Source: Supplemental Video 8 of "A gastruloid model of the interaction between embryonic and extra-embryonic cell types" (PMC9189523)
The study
The authors grow small aggregates from mouse embryonic stem cells (mESCs) alone (gastruloids) or from mESCs mixed with extraembryonic endoderm (XEN) cells, and compare how they develop in culture.

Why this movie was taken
It is one of three live recordings (Videos 6-8) of gastruloids without XEN cells, the comparison for mixed aggregates in Videos 3-5. The file has no descriptive caption; the condition is inferred from its number and the text. The mESCs carry a Sox1-GFP reporter (green; SOX1 is a neural progenitor marker); the grey channel appears to be transmitted light. 200 cells were seeded, given the WNT activator CHIR99021 from 48 to 72 h, then moved to a glass-bottom chamber and imaged on an epifluorescence microscope every 40 min for 24 h, from 72 h after seeding; 37 frames fit this. Single panel; no clock or scale bar visible in the frames supplied.

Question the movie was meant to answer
Does Sox1 reporter signal change over this period, where is it, and how are the positive cells arranged as the aggregate develops?

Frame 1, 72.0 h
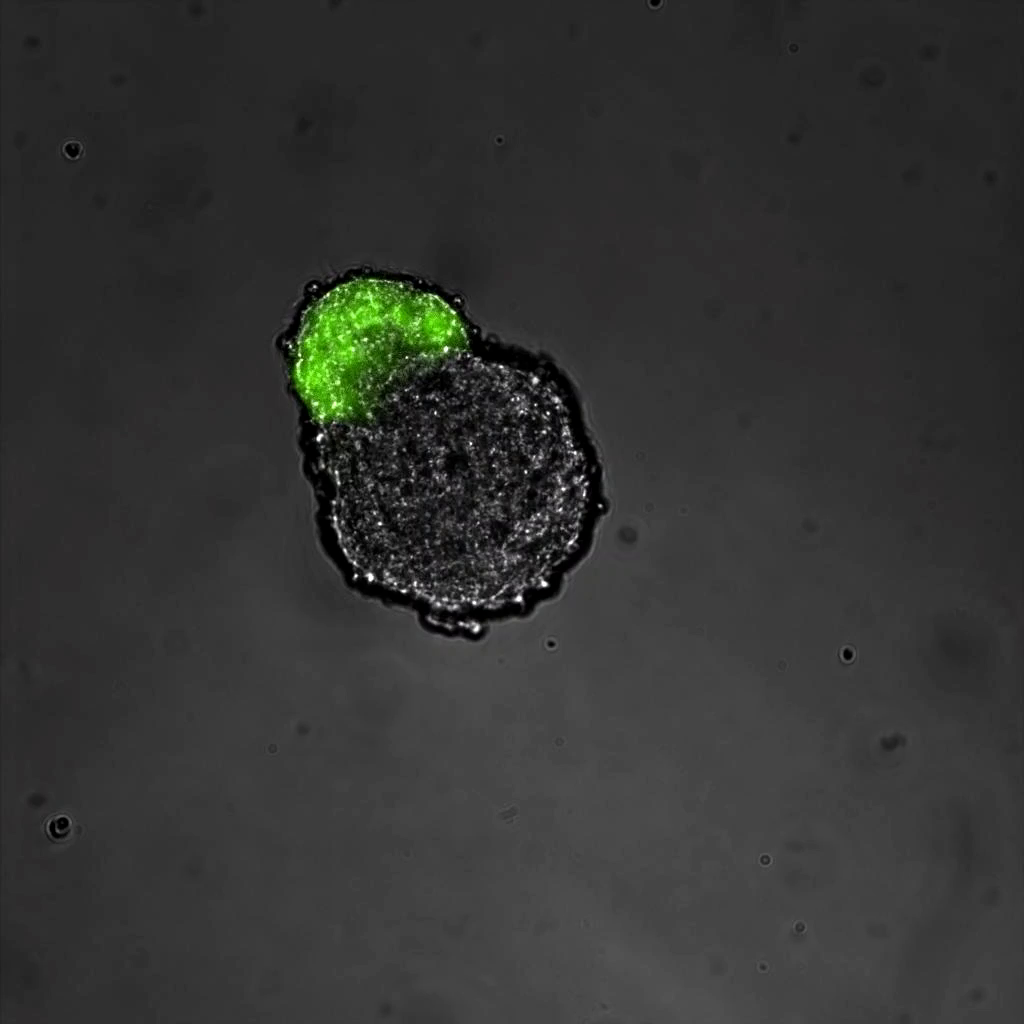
A gastruloid is a self-organising ball of mouse embryonic stem cells that have left pluripotency and are choosing germ-layer fates without the extraembryonic tissues that would pattern an embryo. In other gastruloid work, Brachyury already polarises and neural-like cells already appear by 48 h, before any WNT activator is added (PMC11607688); the CHIR pulse then boosts Brachyury throughout the aggregate and favours elongation (PMC5702072). Cells outside the mesodermal programme can become neural and switch on Sox1, which the GFP reports. With no XEN cells here, the movie asks what the stem-cell lineage does with its neural cells on its own.

At the end of the pulse, this aggregate is already polarised. Sox1-positive cells fill a smaller lobe at one pole, while the larger, rounded body shows no evident reporter. The narrow boundary and the notch on one flank suggest that the two populations have separated, probably through differences in adhesion or surface tension. The two sister recordings without XEN cells also begin with one Sox1-positive lobe at one pole, so a chance fusion of two aggregates is an unlikely cause. Within the lobe, reporter is strongest in an outer crescent and weaker toward the body, perhaps because fewer cells express it there; widefield light cannot resolve a lumen or epithelium. GFP is long-lived, so the signal reports recent as well as current Sox1 expression.

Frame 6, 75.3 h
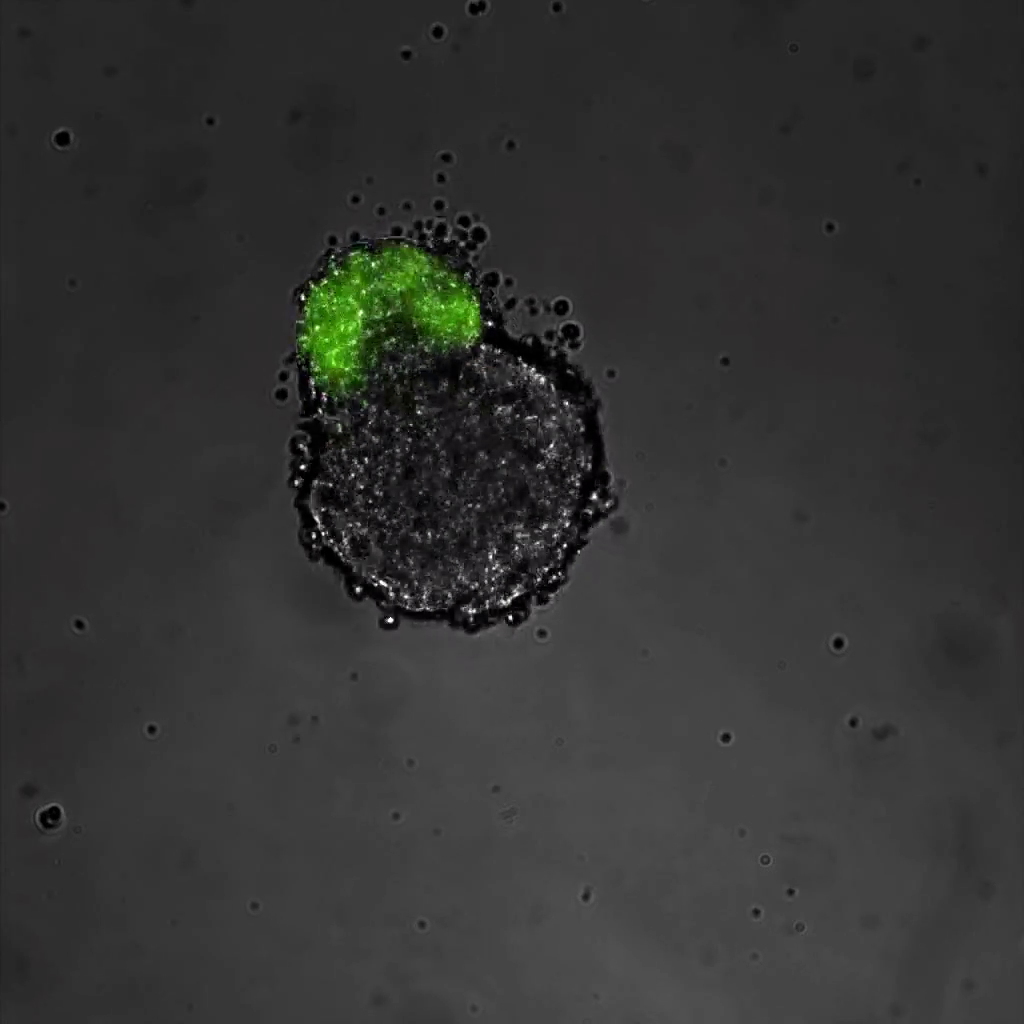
The two populations stay segregated, but the Sox1-positive cells now form a clearer cup. The reporter-poor pocket beside the body has widened, leaving two bright arms joined across the outer pole. Body cells may be pushing into the lobe as its neural cells spread around them, or the lobe may be rearranging around a poorly expressing core. The body gains no evident reporter, so the neural domain is not spreading into it. Reporter in the lobe dims modestly; because GFP is stable, bleaching, focus or thinning tissue are as likely as reduced Sox1 expression.

The aggregate is also shedding cells. Small round bodies first appear near the notch, then collect around the lobe and the adjoining shoulder, while the body's rim becomes beaded with rounded cells. They are probably dying cells or fragments squeezed from the surface, perhaps stressed by transfer or poorly integrated, and they carry no obvious GFP. The main tissue stays cohesive and barely lengthens, so this is local remodelling rather than axial elongation.

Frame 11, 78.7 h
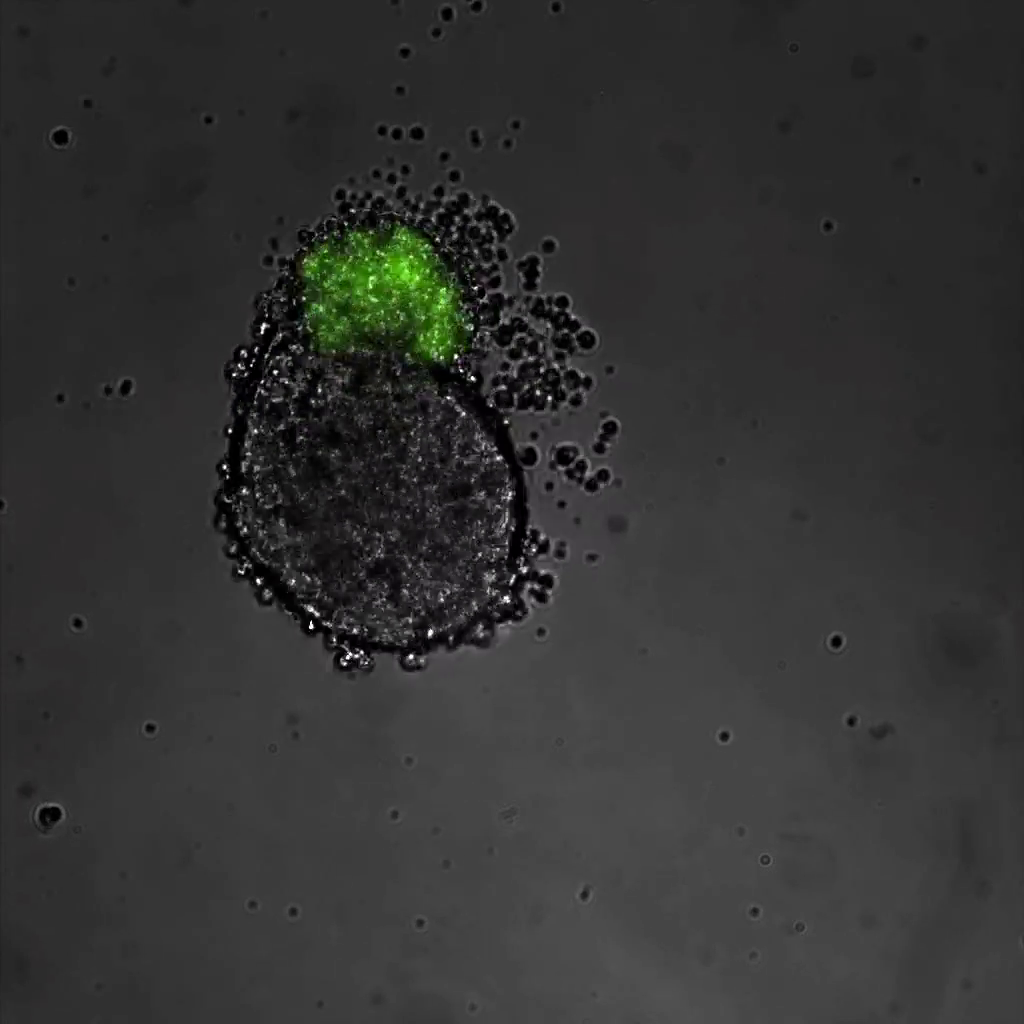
The gastruloid is now remodelling as a whole: the body narrows toward the Sox1-positive pole and the two-lobed outline becomes an egg, about a tenth longer along the lobe-body axis. The body swings into line with the lobe and its tissue smooths the shoulder on one flank, while a shallower notch remains on the other. Cell rearrangement under tissue tension could do this, and it may be early elongation, but rolling of the free aggregate could contribute.

The neural cells draw into a compact cap. The longer arm of the cup shortens and the reporter-poor pocket largely fills between 77.3 and 78.7 h, which argues against a fixed, non-expressing core. Sox1-positive cells may have moved in, or the lobe may have turned. The reporter fades to about 70% of its starting mean by 78.0 h and then stops falling, so the early decline is not a steady loss of Sox1 expression; bleaching alone would not be expected to stop so abruptly. The body still gains no clear reporter, so the fate boundary holds.

Shedding accelerates from about 77.3 h, mostly around the lobe and along the notched flank. The loose cells lack obvious GFP, so they probably come from the reporter-negative surface, or have lost GFP while dying.

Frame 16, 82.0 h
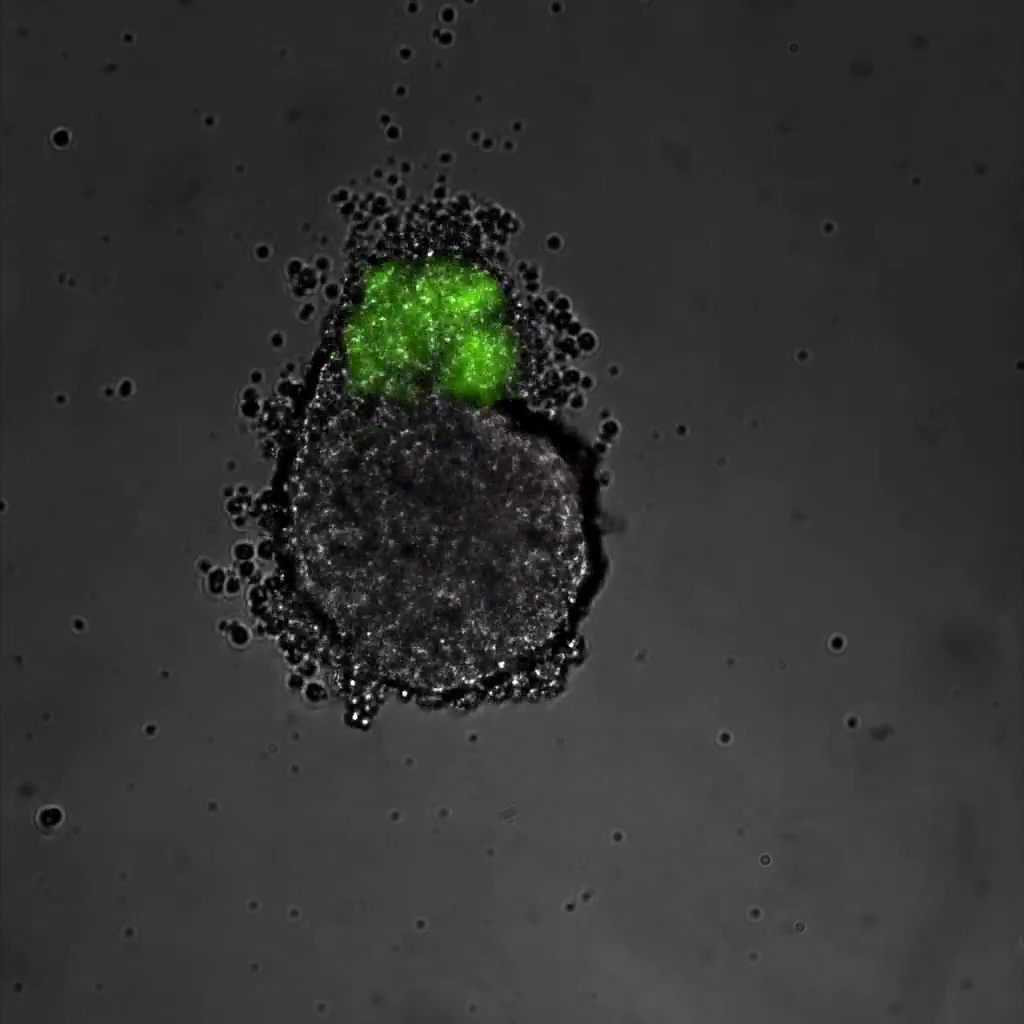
The Sox1-positive domain has stopped fading and begun to grow. Between 78.7 and 82.0 h its projected area rises by roughly a fifth to a quarter and its mean reporter recovers slightly, so division of neural cells, new Sox1 activation, or both are probably adding to it, although flattening of the lobe could enlarge its outline. From about 80 h, the group beside the notch rounds into its own bright cluster, and a dim cleft separates it from the rest of the cap, which also becomes lumpier by 82 h. These cells may be adhering more tightly to one another, perhaps starting to organise as neural epithelium, but no lumen or cell polarity is resolved. The brighter patches could reflect packing or focus as much as stronger Sox1 expression. The body remains without clear reporter, so neural identity is still confined to one pole.

The aggregate stays about the same length while its body broadens and the notch deepens again, which weakens my earlier suggestion of early elongation and favours turning or reversible rounding. Rounded cells come away in quantity from the flank opposite the notch, mainly after 81.3 h, as the aggregate shifts away from that side. Movement probably strips loosely attached, possibly dying cells, so their distribution partly records where the aggregate has been.

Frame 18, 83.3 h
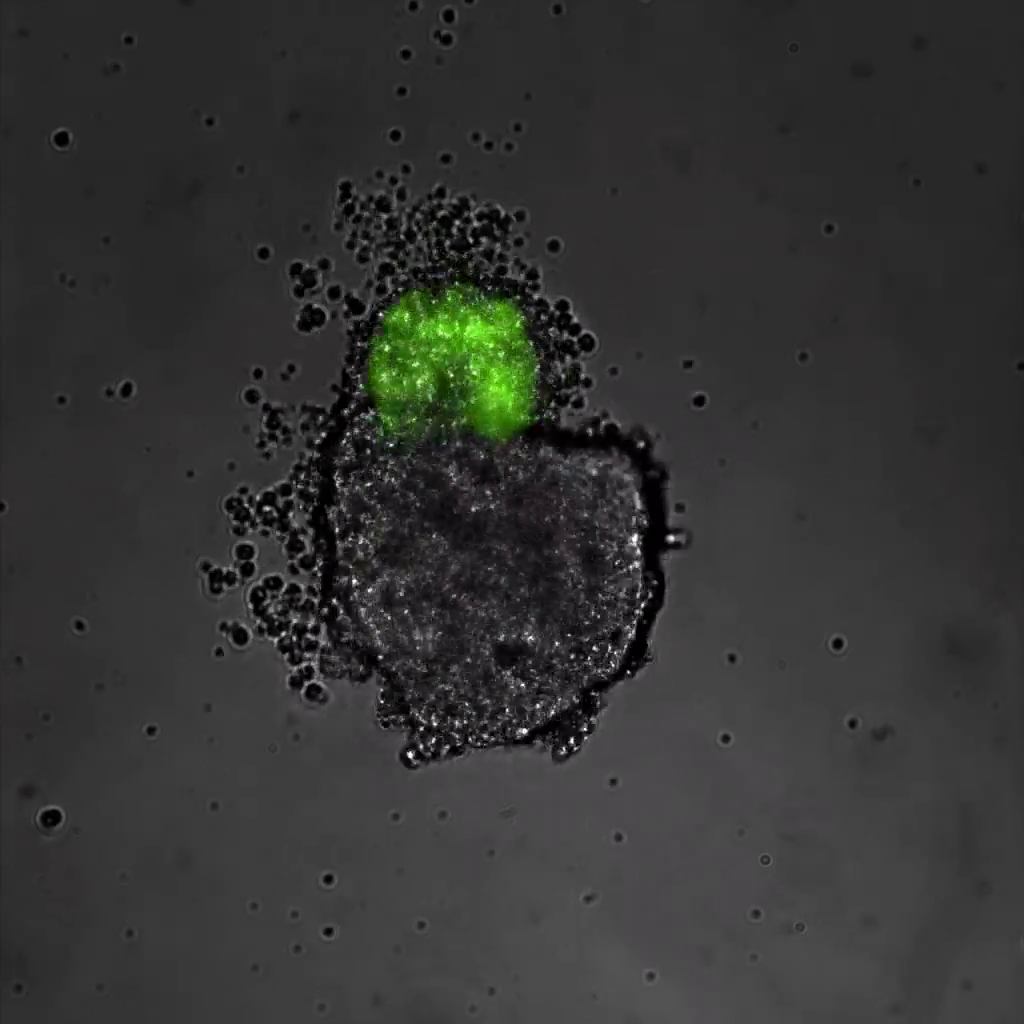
The Sox1-positive cells are still rearranging, and the separate cluster beside the notch proves temporary. Its cleft is distinct at 82.7 h but has closed by 83.3 h, when the cluster rejoins the cap as one bright arm. A dim pocket again opens toward the body, restoring a cup-like arrangement. This weakens my suggestion that the cluster was an early step toward neural epithelium; shifting cell contacts or a turning lobe explains it better. Total reporter in the lobe rises by about a fifth in these 1.3 h, mainly because the arm beside the notch brightens. Denser packing or better focus there could add to any real rise in Sox1 expression. The body gains no clear reporter, so neural identity strengthens in place without spreading.

The reporter-negative body bulges beside the lobe, squaring its shoulder and sharpening the notch, while its far end tapers slightly. Uneven surface tension or local growth could do this, though rolling could expose a different profile. The aggregate keeps drifting toward the notched flank while many shed cells stay in place, supporting the idea that they mark its former position.

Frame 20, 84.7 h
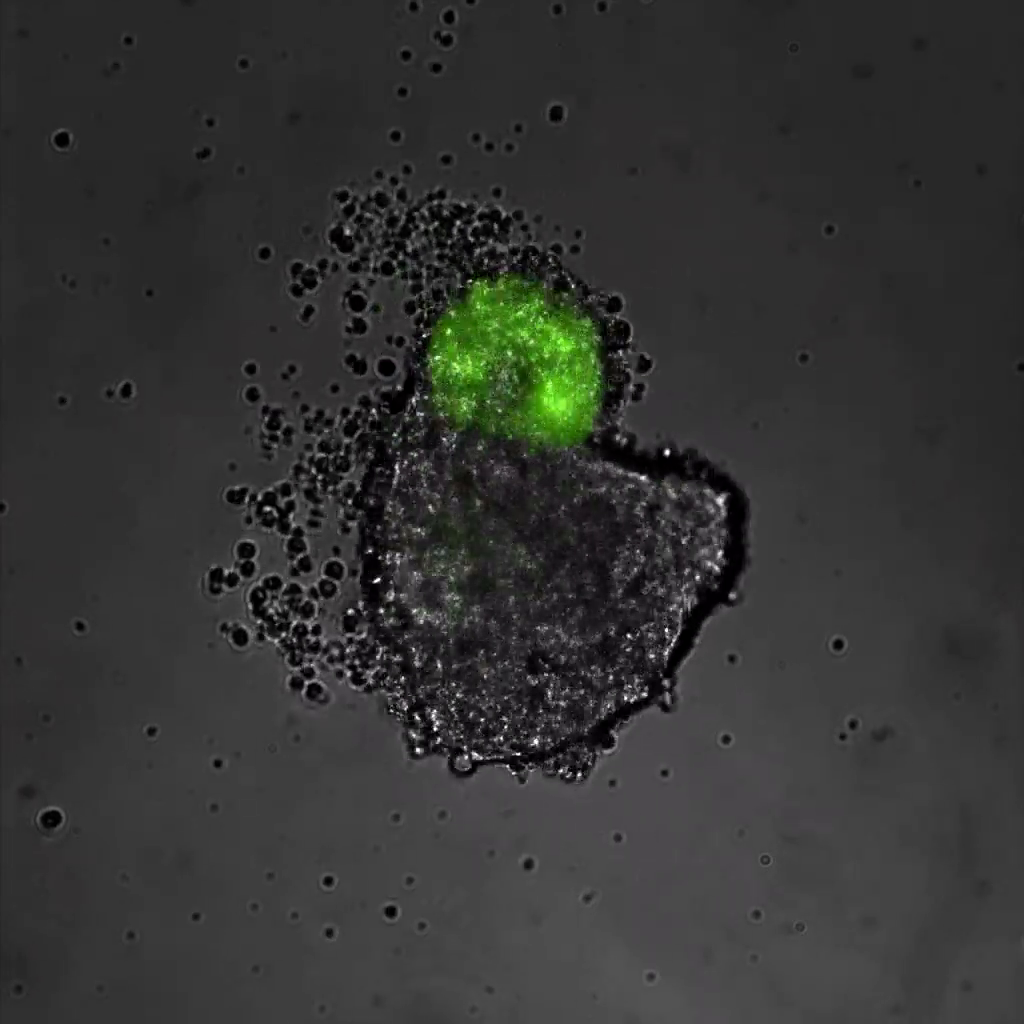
The Sox1-positive cells are rounding up again while the reporter-negative body pushes out a blunt shoulder. The dim pocket that opened toward the body is now nearly enclosed, because Sox1-positive cells span its body-facing side by 84.7 h and turn the cup into a rough ring. Cells closing around a reporter-poor centre could do this, as could a cup seen from a new angle; the ring does not show that a lumen has formed. The cells beside the notch remain brightest.

A faint, diffuse reporter signal appears inside the body, toward the flank opposite the notch, at 84.0 h and is broader at 84.7 h. It may mark a few body cells starting Sox1 expression away from the lobe, but at this level out-of-focus light is also possible, so the fate boundary needs watching.

The shoulder moves farther than the opposite flank, so the body truly widens in outline as well as drifting. Local growth or cell rearrangement could drive this, with some turning, since the lobe shifts more than the far end.

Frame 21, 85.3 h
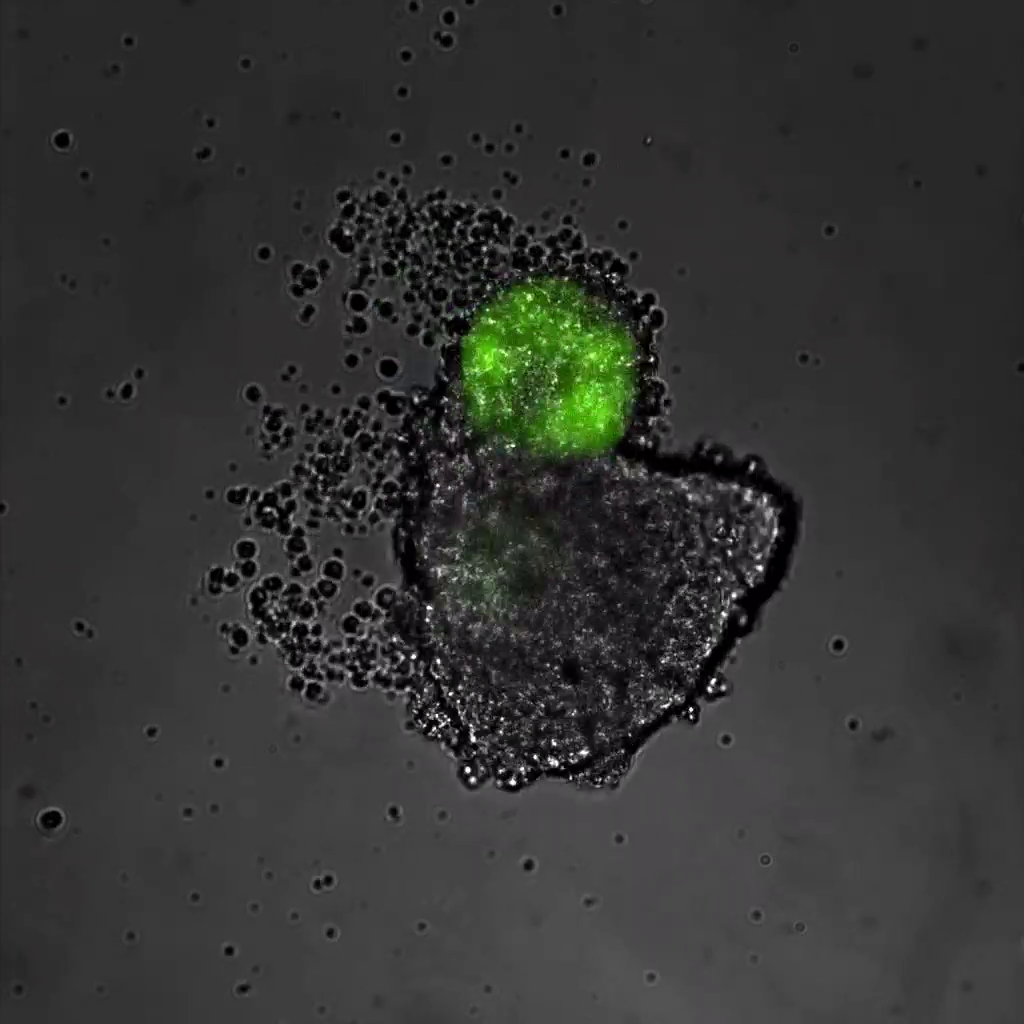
The faint reporter signal inside the body now looks more like a real second group of Sox1-positive cells. It persists for a third frame, gathers into a somewhat more distinct patch, and travels with the drifting body while a dim band still separates it from the lobe. A few body cells may be starting Sox1 expression, or a deeper group may be turning into view. It remains far weaker than the lobe, and out-of-focus light is not excluded.

Within the lobe, the Sox1-positive cells keep their rough ring around a dim centre. Signal evens out as the arm opposite the notch brightens and the patch beside the notch becomes less concentrated, fitting shifting packing or focus better than a change in expression.

The whole aggregate slides further toward the notched flank. The shoulder and the opposite flank advance by nearly the same amount, while the lobe moves only about two-thirds as far. The body is therefore mostly shifting as a unit past the lobe in this interval, and its outgrowth at the shoulder adds little. Shed cells left on the trailing side barely move, so this is not flow of the medium.

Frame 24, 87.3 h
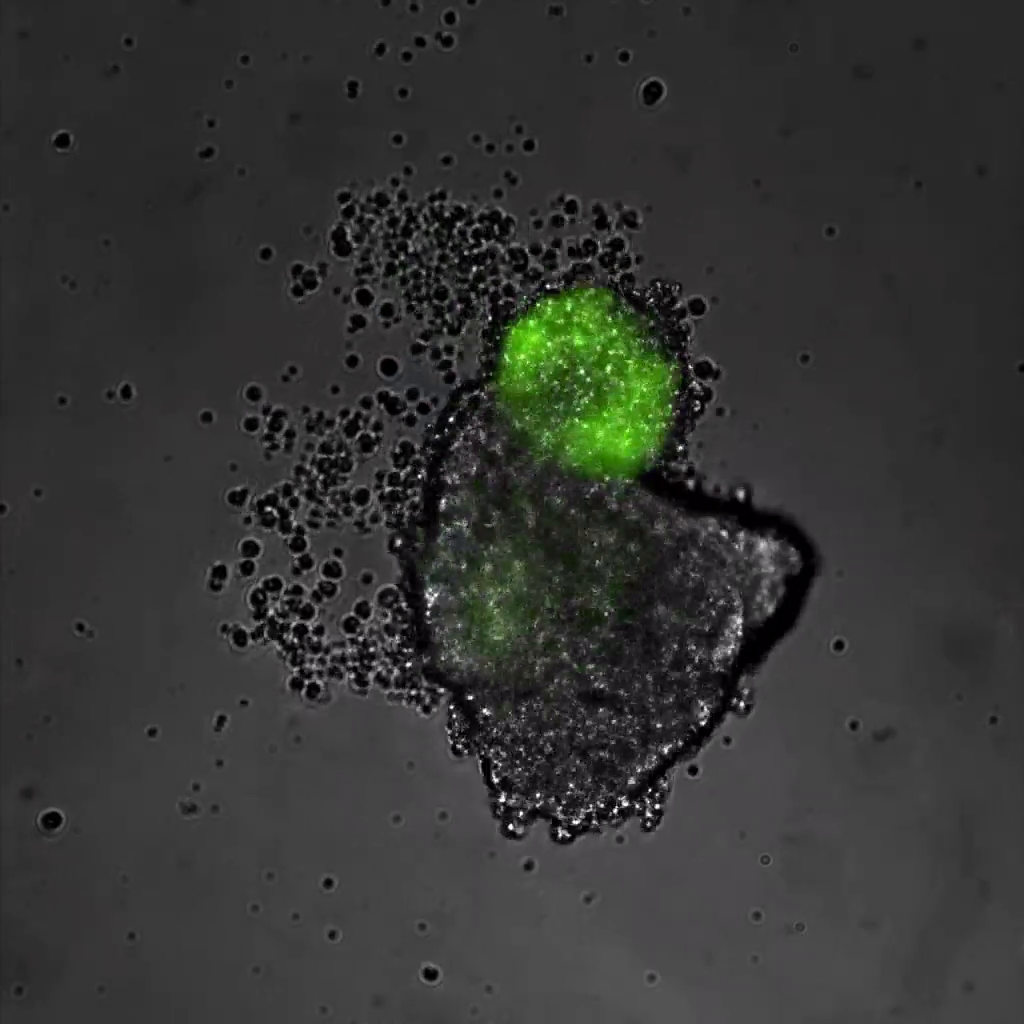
The reporter-negative body no longer looks uniformly non-neural. Its faint Sox1-reporter signal strengthens and spreads through the middle of the body over four frames, while its brightest part lies slightly farther from the lobe than before. The far end and shoulder stay at their earlier level. That makes glow from the lobe a poor explanation. A second group of cells is probably switching on Sox1, although a deeper positive group turning into focus remains possible. In other work, WNT- and FGF-treated stem cells that resemble neuromesodermal progenitors turn on Sox1 after WNT activation is withdrawn (PMC4144800), so the end of the CHIR pulse about 12 h before the signal emerged may have released body cells to do the same. The group is still much dimmer than the lobe and has no sharp edge.

The body is also remodelling into distinct protrusions. By 86.7 h its far end narrows and pushes outward, with an indentation on the flank opposite the notch, and the aggregate lengthens by nearly a tenth. The shoulder sharpens into a paler, probably thinner point beyond a curved internal boundary. Local outgrowth or rolling could produce both.

The Sox1-positive lobe grows slightly, keeps its rough ring and tilts toward the notch, leaving shed cells behind at its outer pole.

